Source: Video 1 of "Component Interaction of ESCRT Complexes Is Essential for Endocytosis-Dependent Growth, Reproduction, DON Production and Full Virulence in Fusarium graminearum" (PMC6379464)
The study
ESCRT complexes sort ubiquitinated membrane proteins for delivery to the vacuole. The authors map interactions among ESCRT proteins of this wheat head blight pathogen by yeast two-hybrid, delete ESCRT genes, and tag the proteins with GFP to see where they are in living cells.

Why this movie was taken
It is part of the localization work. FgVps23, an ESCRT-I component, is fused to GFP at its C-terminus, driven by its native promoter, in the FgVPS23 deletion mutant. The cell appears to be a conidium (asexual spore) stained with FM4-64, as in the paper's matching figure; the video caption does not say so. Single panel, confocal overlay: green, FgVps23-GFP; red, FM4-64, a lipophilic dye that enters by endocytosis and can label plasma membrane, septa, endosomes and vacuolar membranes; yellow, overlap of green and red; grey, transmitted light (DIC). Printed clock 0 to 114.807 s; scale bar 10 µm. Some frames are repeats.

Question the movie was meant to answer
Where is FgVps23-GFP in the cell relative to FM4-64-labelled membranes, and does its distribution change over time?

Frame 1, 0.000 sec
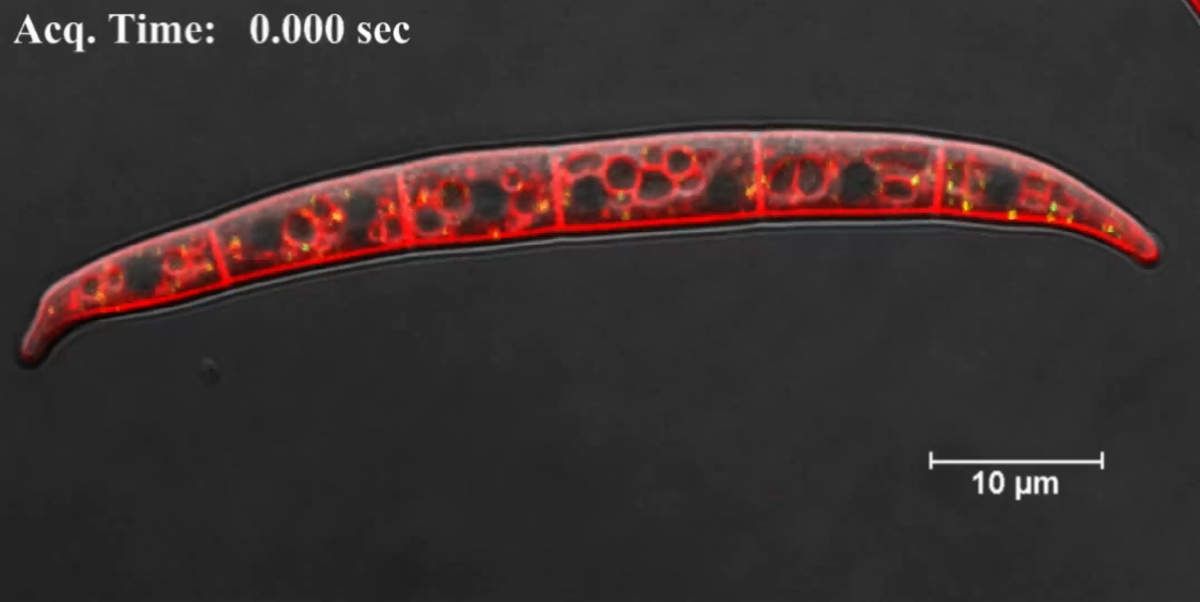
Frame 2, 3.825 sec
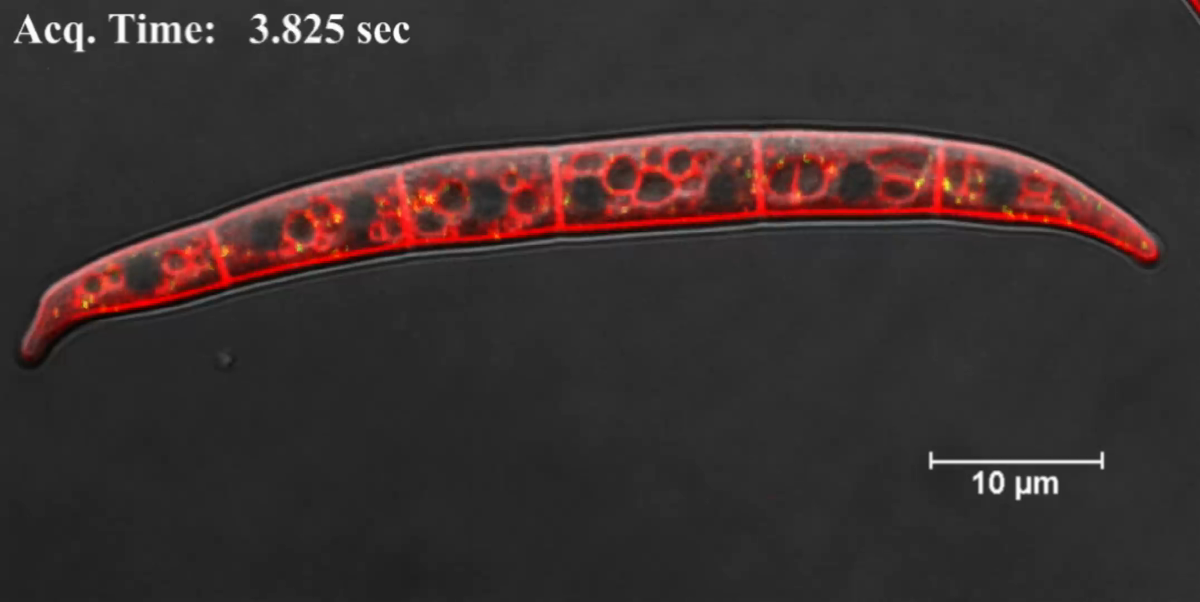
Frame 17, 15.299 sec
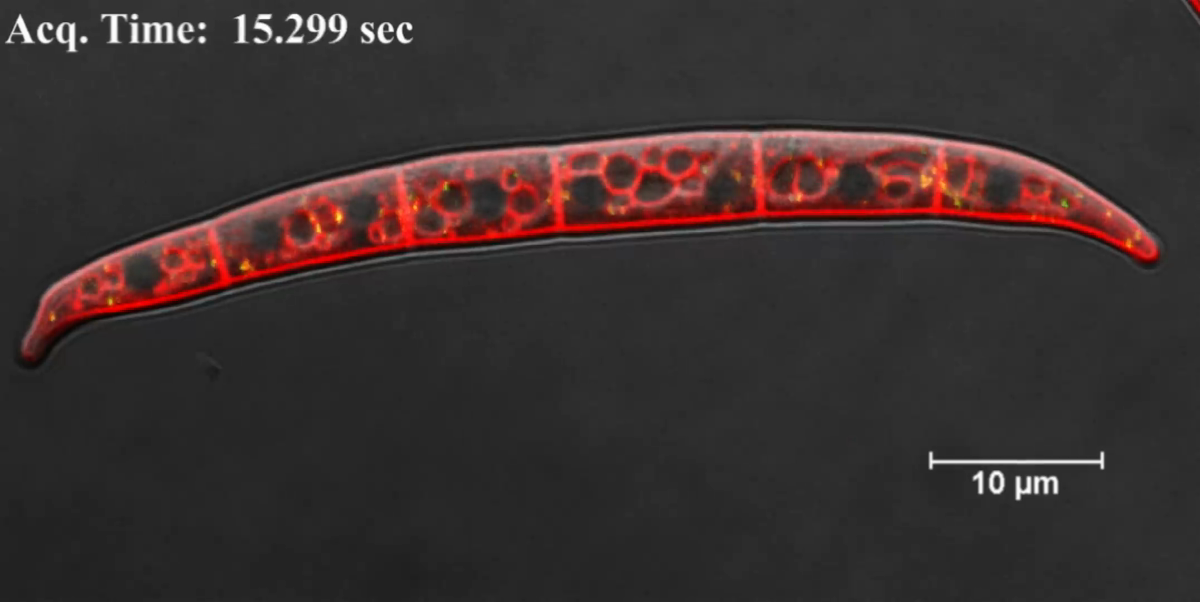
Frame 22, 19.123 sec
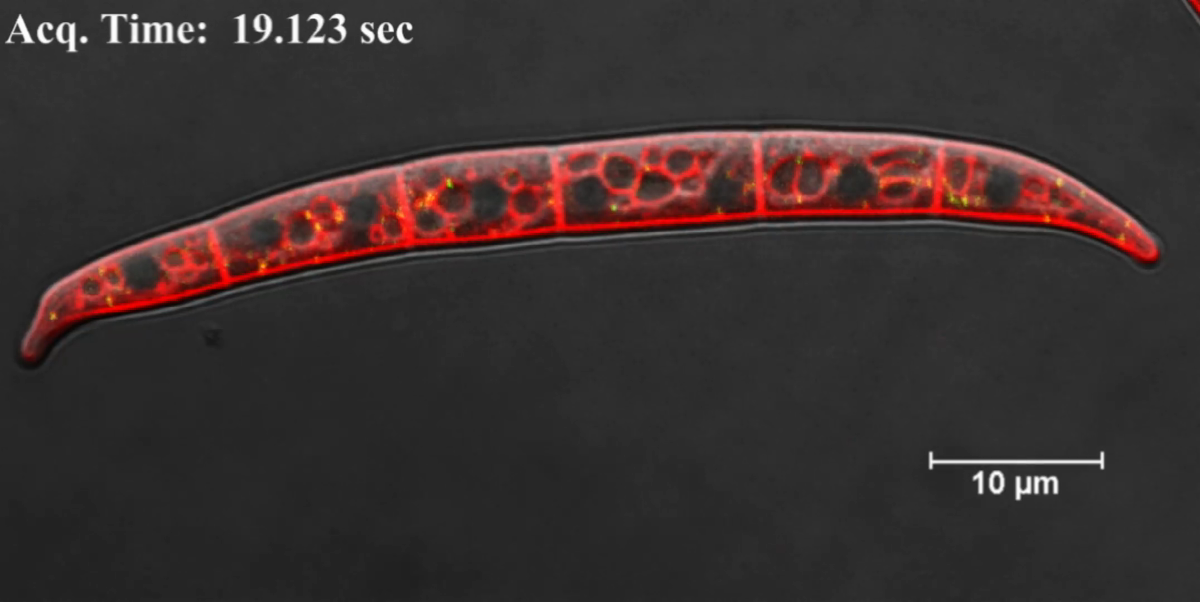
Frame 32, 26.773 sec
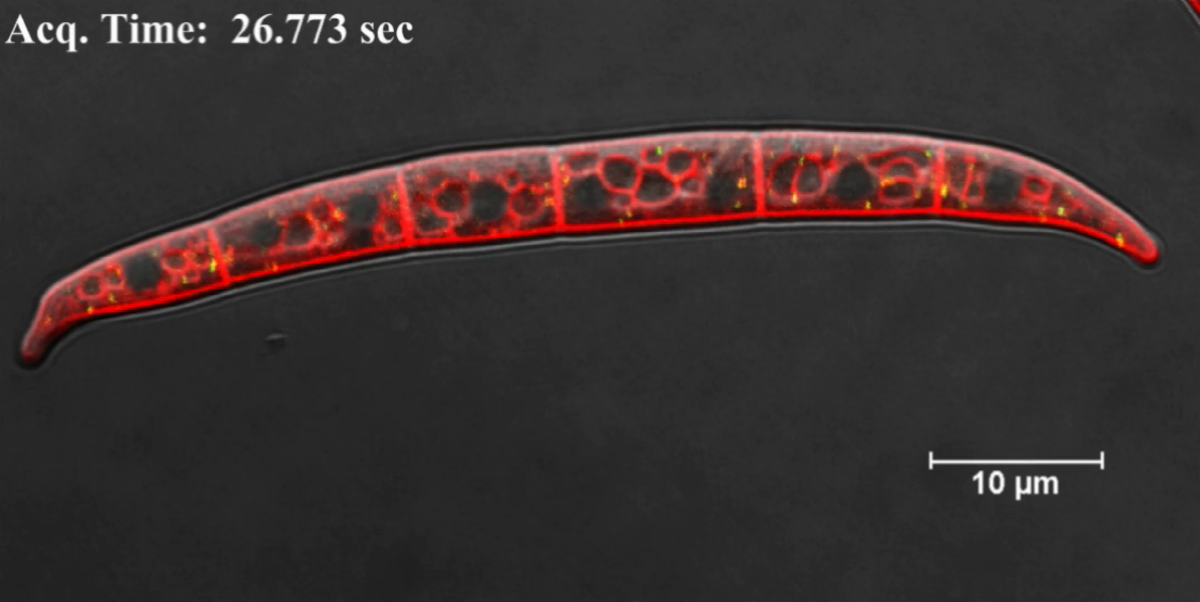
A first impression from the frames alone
Septa act as recurrent gathering points for FgVps23 puncta, possibly septal microtubule-organizing sites. Seen: puncta gather, disperse and regather beside septa. By the notes' measurement, the strip near septa is 29% of area but holds 44% of punctate signal. Established: in Aspergillus, septa can carry microtubule-organizing centres and motors move early endosomes on microtubules. Inference: minus-end-directed motors could collect endosomes at septa, giving an ordered mechanism for pockets that fill and empty independently, without needing movement through the pore. Endocytosis at septal membrane and crowding between vacuoles and septum are alternatives.

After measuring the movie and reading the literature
Sorting-machinery spots flank the middle of spore cross-walls
In six spores of a wheat fungus, dots carrying protein-sorting (ESCRT) machinery were concentrated within about one micrometre of the centre of 30 of 31 cross-walls, near where the pore between neighbouring cells is expected, rather than along the whole wall; the cause is untested.

What is missing comes first: no microtubule, motor, pore or unrelated-organelle marker, and no inhibitor, exists in these data. The proposed cause, microtubule-organizing centres at septa, is therefore untested. The placement of puncta can be measured.

Each movie holds 31 real time points 3.8 s apart. The broad claim, that strips beside septa are enriched, mostly fails: within 1.5 um of septa the main movie has 32% of puncta in 30% of accessible area, and three other movies have slightly less than their area share.

A narrower pattern is strong. Within 0.3-1.2 um of the wall, the central part of the width has about two to three times the density of the neighbouring part, while elsewhere the cell's central axis is poor in puncta. Across six conidia, each expressing a different ESCRT-I, -II or -III fusion, this holds at 30 of 31 septa and 55 of 62 flanks. The average septum shows two spots, one each side, about half a micrometre from the wall. Dye bleed-through fails, because equally red parts of the septum are not green.

Several results limit this. Vps25 is weak (1.45-1.9 times), and one of its septa is the exception in a check. Per accessible area, the true septal positions were the best placement in only two of six movies, though p stayed at 0.02 or below. FM4-64 is also raised in front of the septum centre, so other membranes collect there. Zones were chosen after seeing the maps, and there is one cell per protein. Supplementary Figure 3 shows no clear paired focus at hyphal septa.

Signal at these places fluctuates over seconds to tens of seconds, and the two faces vary independently on average, but the median flank is occupied in 81% of frames, so "fill and empty" overstates it. Persistence compared with elsewhere is mixed.

The likeliest accounts are a passive pocket of cytoplasm before the septum centre, delivery to a septal microtubule organizer, or a pore-rim tether. Active collection of either kind is about as likely as not.

The paper's text, Figure 7 and Supplementary Figure 3 describe mobile puncta beside vacuoles and do not analyse septa. The nearest paper opened reports activated dynein moving to septa in Aspergillus hyphae. Ten searches of open papers, several seen only as abstracts, found no report of ESCRT puncta flanking septum centres. The decisive experiment is ESCRT-GFP with tubulin, a pore marker and an unrelated organelle, with and without microtubule depolymerization, imaged several times per second.

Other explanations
1. Passive packing, about 40%: a pocket of cytoplasm in front of the septum centre, free of vacuole and nucleus. For: FM4-64 just off the septum is also higher at the centre than beside it (e.g. main 99-107 v 68-78 at 0.5-1 um), so other membranes gather too; whole-strip excess nearly vanishes on accessible-area normalisation; per accessible area the septal placement is the single best in only 2/6 movies. Against: centre excess of 1.45-5.4x survives every accessibility and brightness threshold. The mask uses one optical plane and the red channel, so this is not excluded.
2. Tether or local endocytosis/recycling at the pore rim, without a microtubule organizer, about 20%. For: proteins tether Woronin bodies there (PMC5345055 abstract); short-lag persistence at the centre is higher in Vps22, Vps25 and Vps20. Against: it is about equal or lower in the main movie, Vps28 and Vps36. Endocytosis over the whole septum is disfavoured by low outer-septum counts.
3. FM4-64 bleed-through, saturation or display, about 5%. Against: on the septum in the main movie red is 187 v 177 but green 12.5 v 5.7 (centre v middle), and 22-29 v 8-11 beside it. Green dips on the septum in most profiles, but scarcely on the right side of Vps22 and Vps20.
4. Bleaching, drift, repeats: red falls about 11%, green is steady in the main movie; repeats removed. Not a cause of a fixed spatial pattern.

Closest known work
Nearest opened: PMC7649786 (passages). Dynein activated by overexpressed truncated HookA moves from tip plus ends to minus ends at septa in Aspergillus. Same: septum as a minus-end destination. Differs: motor in manipulated hyphae, not ESCRT puncta in conidia. Left as new: ESCRT puncta concentrated on both sides of septum centres in six F. graminearum conidia.
Also opened: PMC9882315 (passages), Woronin bodies hitchhike on early endosomes and locate to septa; no endosome focus at septa in the passages read. PMC10441910 (passages), F. graminearum retromer/Rab puncta in conidia; no septal focus in the passages read, figures not seen. PMC7714731 (passages), FgStu2 and microtubules; no septal organizer in passages read. PMC4148197 and PMC3282709 (word search for septa/septum, no match). PMC6065395 (passages), dynein and endosomes at tips.
Not opened, abstract openings only: PMC10823093 (septal-pore MTOC of A. nidulans, not recognised in N. crassa), PMC5345055 and PMC10023807 (pore proteins, Woronin bodies).

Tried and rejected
Whole-strip enrichment: mostly lost on accessible-area normalisation. Longer residence at septa: mixed, higher in 3 movies, equal or lower in 3. Synchrony across the pore: mean r 0.03, individual septa from -0.43 to 0.51. Bleed-through: rejected. A first transverse-peak calculation (end of) gave peaks at the edge at most septa and 8/31 at the centre; I attribute this to empty bins returning NaN, and the version excluding empty bins and the septum itself gave 30/31. Tracking toward septa not attempted at 3.8 s sampling.

